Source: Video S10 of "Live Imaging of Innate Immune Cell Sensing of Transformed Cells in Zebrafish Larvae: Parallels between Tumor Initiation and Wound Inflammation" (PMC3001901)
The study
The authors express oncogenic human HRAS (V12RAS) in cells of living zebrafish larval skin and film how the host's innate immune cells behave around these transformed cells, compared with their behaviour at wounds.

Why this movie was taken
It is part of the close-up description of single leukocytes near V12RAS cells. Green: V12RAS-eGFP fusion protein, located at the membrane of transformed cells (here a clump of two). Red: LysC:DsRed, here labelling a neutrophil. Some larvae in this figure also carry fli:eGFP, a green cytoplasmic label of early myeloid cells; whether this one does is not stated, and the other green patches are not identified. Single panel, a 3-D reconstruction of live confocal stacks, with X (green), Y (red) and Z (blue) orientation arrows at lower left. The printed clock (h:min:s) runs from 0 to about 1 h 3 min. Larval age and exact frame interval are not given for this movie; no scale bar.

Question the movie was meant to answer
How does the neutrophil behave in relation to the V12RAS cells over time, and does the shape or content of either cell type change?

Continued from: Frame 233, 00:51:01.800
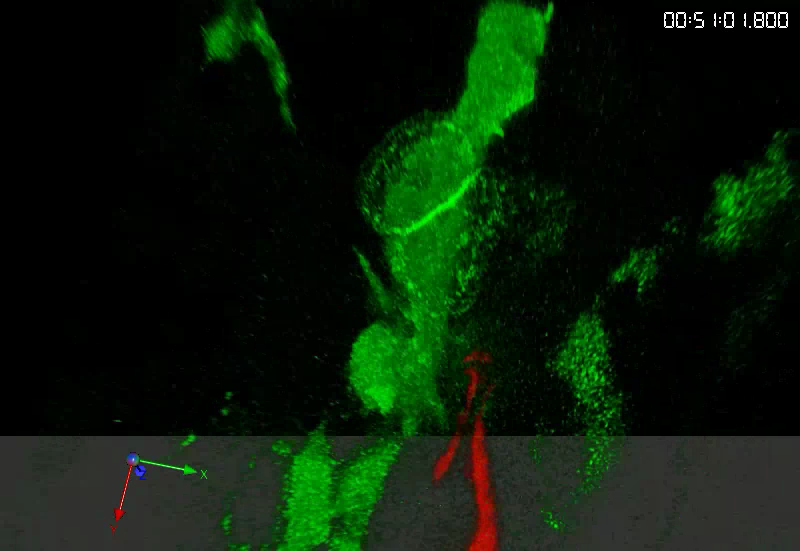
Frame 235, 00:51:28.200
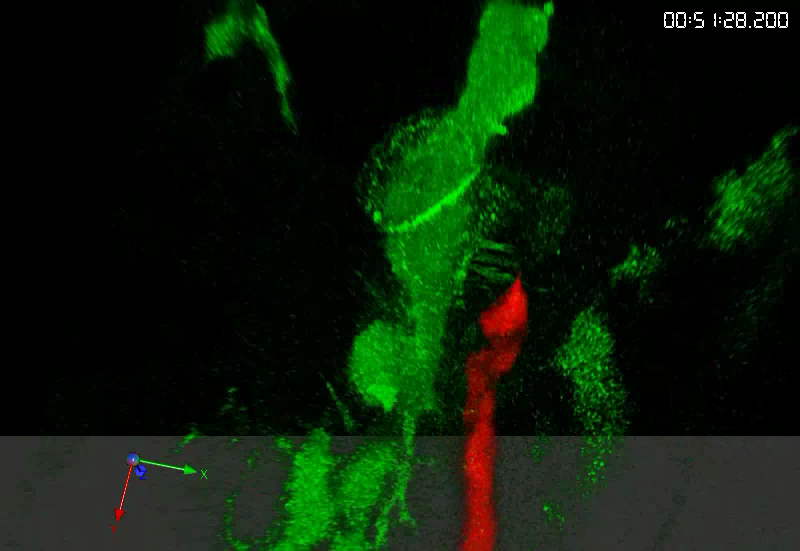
The neutrophil gathers into one front and surges to the edge of the nearer V12RAS cell. By 51:15 its faint tip has bent outward into a new lobe while the side arm shortens. By 51:28 that arm is gone and the front is a bright, pointed wedge on a thickened body. The advance speeds up in the second 13 seconds. Actin protrusion with cytoplasm squeezed forward by rear contraction probably fills the front, although a shift toward the imaged depth could add brightness.

As the tip arrives, several fine, parallel eGFP streaks lie across the narrow gap beside the V12RAS cell's rim. Filopodia or membrane tethers reaching toward the neutrophil would make contact two-sided, but similar parallel streaks appeared at 20:54, just before the whole field jerked, and nearby eGFP structures are combed at the same moment here. Movement of the larva during the scan is therefore the likelier cause. Firm contact is not established, and I see no clear eGFP uptake.

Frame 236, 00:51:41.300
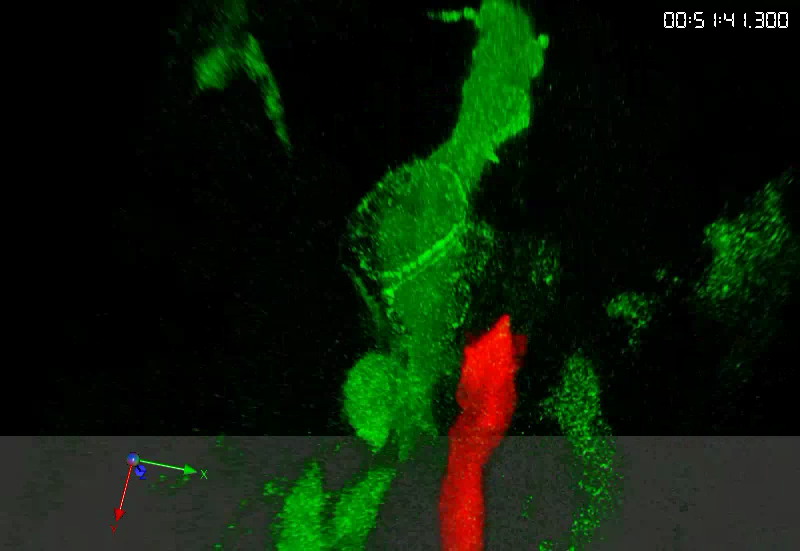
The neutrophil fills out its new front more than it advances. The whole field jumps together in these 13 seconds, and relative to the V12RAS pair the pointed tip gains little ground. The narrow, kinked neck behind it has become a broad, bright head on a straighter, thicker body. Rear contraction probably drives cytoplasm through the constriction into the front, as a crawling leukocyte does when its bulk catches up with its leading edge, although a depth change during the jump could add width and brightness. The head's shoulder now lies nearer the V12RAS cell's flank, but a dark gap remains, with no established contact or clear eGFP uptake.

The fine eGFP streaks have vanished, leaving a speckled rim, which fits scan distortion and not lasting filopodia or tethers. The V12RAS junction shows a second, thinner line, but unlike the parting near 38:42, when the tissue was still, this one coincides with a jump that doubles outlines. It is therefore probably the same junction caught in two positions.

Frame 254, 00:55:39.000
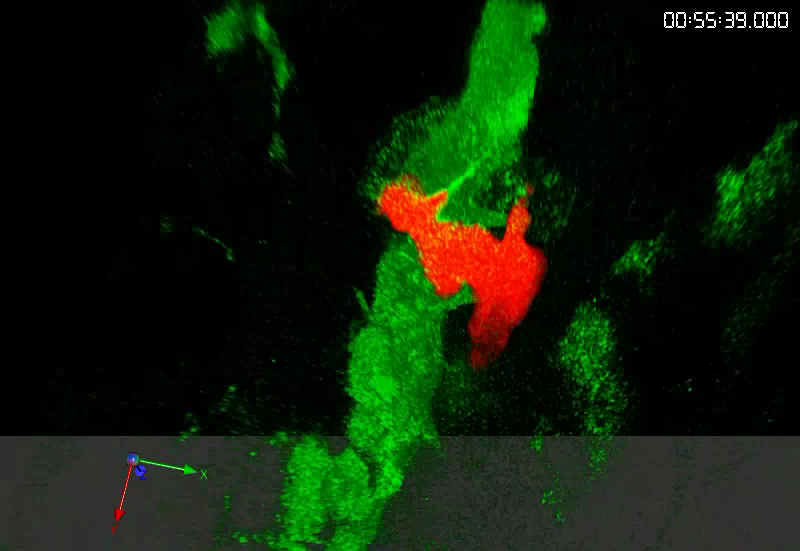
The neutrophil makes firm contact with the nearer V12RAS cell, tests two directions, and puts its bulk into the one across that cell. By 52:21 it has a side lobe overlapping the cell's edge and two short prongs, so its single front was temporary. One prong shoots past the junction within 40 seconds, stays long until about 54:19, then shrinks to a thin strand and a stub by 55:39. Meanwhile the side lobe, static at first, fans out and crosses to the far end of the junction, as the rear tail shortens. Competing actin-rich fronts with rear contraction probably explain this; a local cue or adhesion at the V12RAS surface could favour the winner.

V12RAS-eGFP overlaps the neutrophil's leading edge and lines its concave border, which fits close membrane contact but does not establish uptake. The junction persists, although the neutrophil hides part of it. At 55:39 eGFP strands suddenly bridge the neutrophil's concave edges while the neighbours merge into one column, as at 30:47. Because both appear in one step, movement of the larva during the scan is likelier than membrane pulled taut.

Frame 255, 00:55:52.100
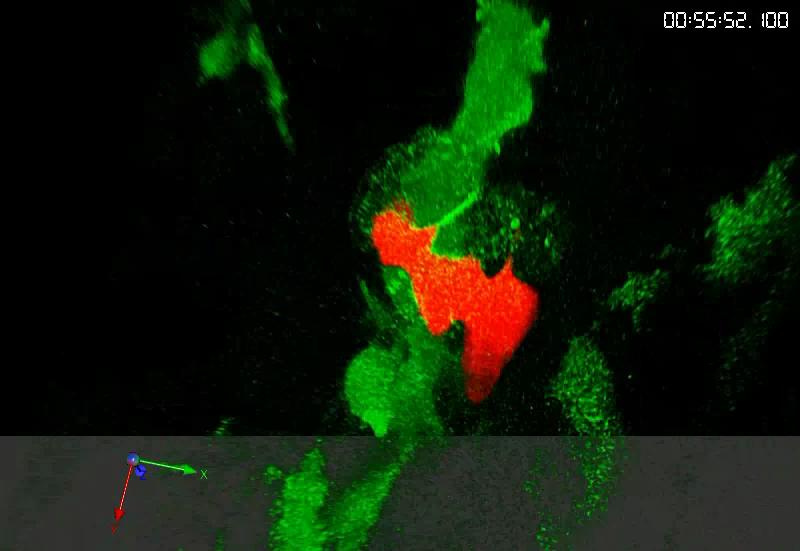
The neutrophil keeps its hold across the V12RAS cells while its losing prong is almost fully withdrawn. Neutrophil and pair shift together with the tissue, so that displacement is a movement of the larva, not crawling. The prong is now a short, thin spike; its stouter look 13 seconds earlier was probably exaggerated by scan distortion, so the withdrawal may be less sudden than it seems. A faint DsRed speck remains near its former tip, beside a bright V12RAS-eGFP spot. This probably marks a thin retraction fibre still stuck to the nearer cell, though a shed fragment or partial depth loss is possible. Meanwhile the lobe at the junction has a small, dim fringe toward the far cell, consistent with a thin protrusion, and the tail does not shorten further.

The eGFP strand between prong and lobe disappears as the neighbours' column separates again, so it belonged to the distorted scan and gives no evidence of taut membrane. The junction stays sharp, both transformed cells remain attached, and I see no clear uptake.

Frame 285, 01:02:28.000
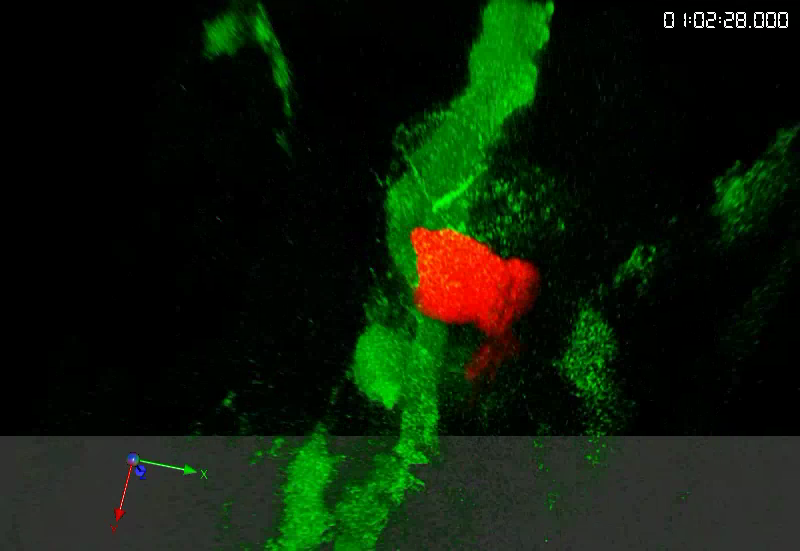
The neutrophil pushes farther onto the far V12RAS cell, then gives up that reach and gathers into a compact body. At 56:58 a pointed process lies along the transformed cells' junction; by 58:04 it is gone, while the leading lobe stretches along the far cell's edge and a narrow waist separates front from rear. After 59:10 the front draws back, the waist thickens and, by 1:02:28, a small gap separates the neutrophil from the junction's end. Failed front adhesion and actomyosin contraction probably explain this. A faint process at the opposite end flickers at 58:57, returns at 1:00:42, is drawn in by 1:01:49 and regrows by 1:02:28. Such cycling fits exploratory protrusion better than a passively dragged tail.

An eGFP spot inside the neutrophil at 1:01:22 sits where a notch had closed around it, vanishes within half a minute, and a similar notch opens at the edge at 1:02:15. It is likelier signal through a closing gap than engulfed V12RAS-eGFP.

The junction persists, though the pair's outlines fade, probably partly with depth. A thin link joins the long eGFP structure to the body beyond it through much of this interval, supporting one long structure, possibly a vessel; its sudden widening at the end is probably scan distortion.

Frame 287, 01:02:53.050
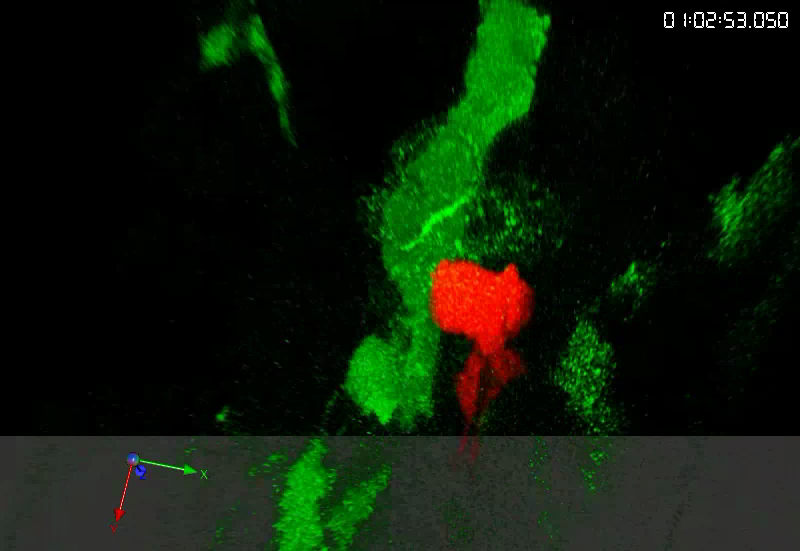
The neutrophil is reversing polarity, letting go of the junction region while pushing a new process out of its opposite end. Relative to the neighbouring tissue, its former front pulls back and rounds into a compact body. The faint process lengthens by at least half within 25 seconds, tapering by 1:02:41 and then forking into two dim strands around a gap. Its tips advance into new territory away from the pair by more than the tissue moves, so active actin protrusion is likely, although a depth change could reveal part of it. The forked shape recalls the far end before the first departure, but the bulk has not followed, so leaving is not established.

The V12RAS junction shows as a longer single line, so the pair remains attached. Its extra length partly lies where no neutrophil covered it, and the neighbouring eGFP structures broaden at the same moment, so movement or tilt during the scan contributes. I see no clear V12RAS-eGFP uptake as the recording nears its end: over the hour, contact has been repeated and reversible, without visible engulfment.

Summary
Neutrophils crawl by actin-driven protrusion and rear contraction, and chemoattractants are known to steer them. Here one neutrophil repeatedly probes a pair of living skin cells carrying membrane V12RAS-eGFP. It is already in contact at 0:00, spreads over the nearer cell by about 4 min and touches the far cell by 5:43. As it leaves one corner at 6:10 the nearer V12RAS cell puts out a ragged tuft, which the neutrophil hooks around at 7:28. It loses contact at about 10:20 and re-engages at 11:13. Stretched between two active ends from about 16 min, it detaches by 21:07 and leaves view by 23:45. The V12RAS face, ruffling before release, then swells a rounded bleb (24:25) that turns ragged and withdraws by 29:41. With no neutrophil in view, the pair's junction parts and re-seals (38:16–39:48) and the nearer cell folds and unfolds its edge (39:48–42:27).

A neutrophil, perhaps the same one, appears at 48:23, makes contact by 52:21 and spreads across both cells until about 58–59 min. It then compacts and extends its opposite end by 1:02:53. A cue from the V12RAS cells may draw it back, but none is visible.

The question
Partly answered. Neutrophil contact is repeated and reversible: attachment, release, departure, then a second visit (0:00, 10:20, 21:07, 52:21, 58:04, 1:02:28). Whether one neutrophil made both visits is unknown. The neutrophil changes between elongated, forked, cupped and compact shapes. The nearer V12RAS cell changes shape both during contact (6:10, 13:11, 19:47) and after it (24:25), then recovers.

Neither cell shows a clear change in content. No V12RAS-eGFP is convincingly engulfed, even after the neutrophil hooks the tuft at 7:28; the eGFP spot inside it at 1:01:22 is probably signal through a closing notch. Both transformed cells stay attached, though their outlines fade, probably partly with depth. With no normal-cell or wound comparison, this movie cannot show that V12RAS causes the attraction.

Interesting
1. The nearer V12RAS cell puts out membrane at places the neutrophil has vacated: a tuft at 6:10 while the neutrophil still holds elsewhere, a smaller one at 13:25, and a hollow bleb at 24:25, minutes after release. Early tufts could be membrane drawn out by adhesion; the late bleb cannot be direct pulling. The events are clear; the cause is uncertain, since later folding needed no visible contact. Test: image F-actin and myosin reporters, and compare blebbing with and without neutrophils.

2. The V12RAS junction splits into two lines and re-seals within about 90 seconds (38:16–39:48). The surrounding tissue is still throughout, so larval movement is not the cause, and adhesion between transformed cells may loosen under tension. Confidence is moderate, because a depth effect remains possible. Test: faster volumetric imaging with tagged E-cadherin, and myosin inhibition.

3. A long eGFP-positive structure lies above or below the pair and extends, then withdraws, a spike (32:33–37:10). It may be a vessel sprouting briefly or a myeloid cell. The spike is fairly secure; the identity and any link to V12RAS are not. Test: separate endothelial and myeloid reporters, comparing protrusions near V12RAS and control cells.

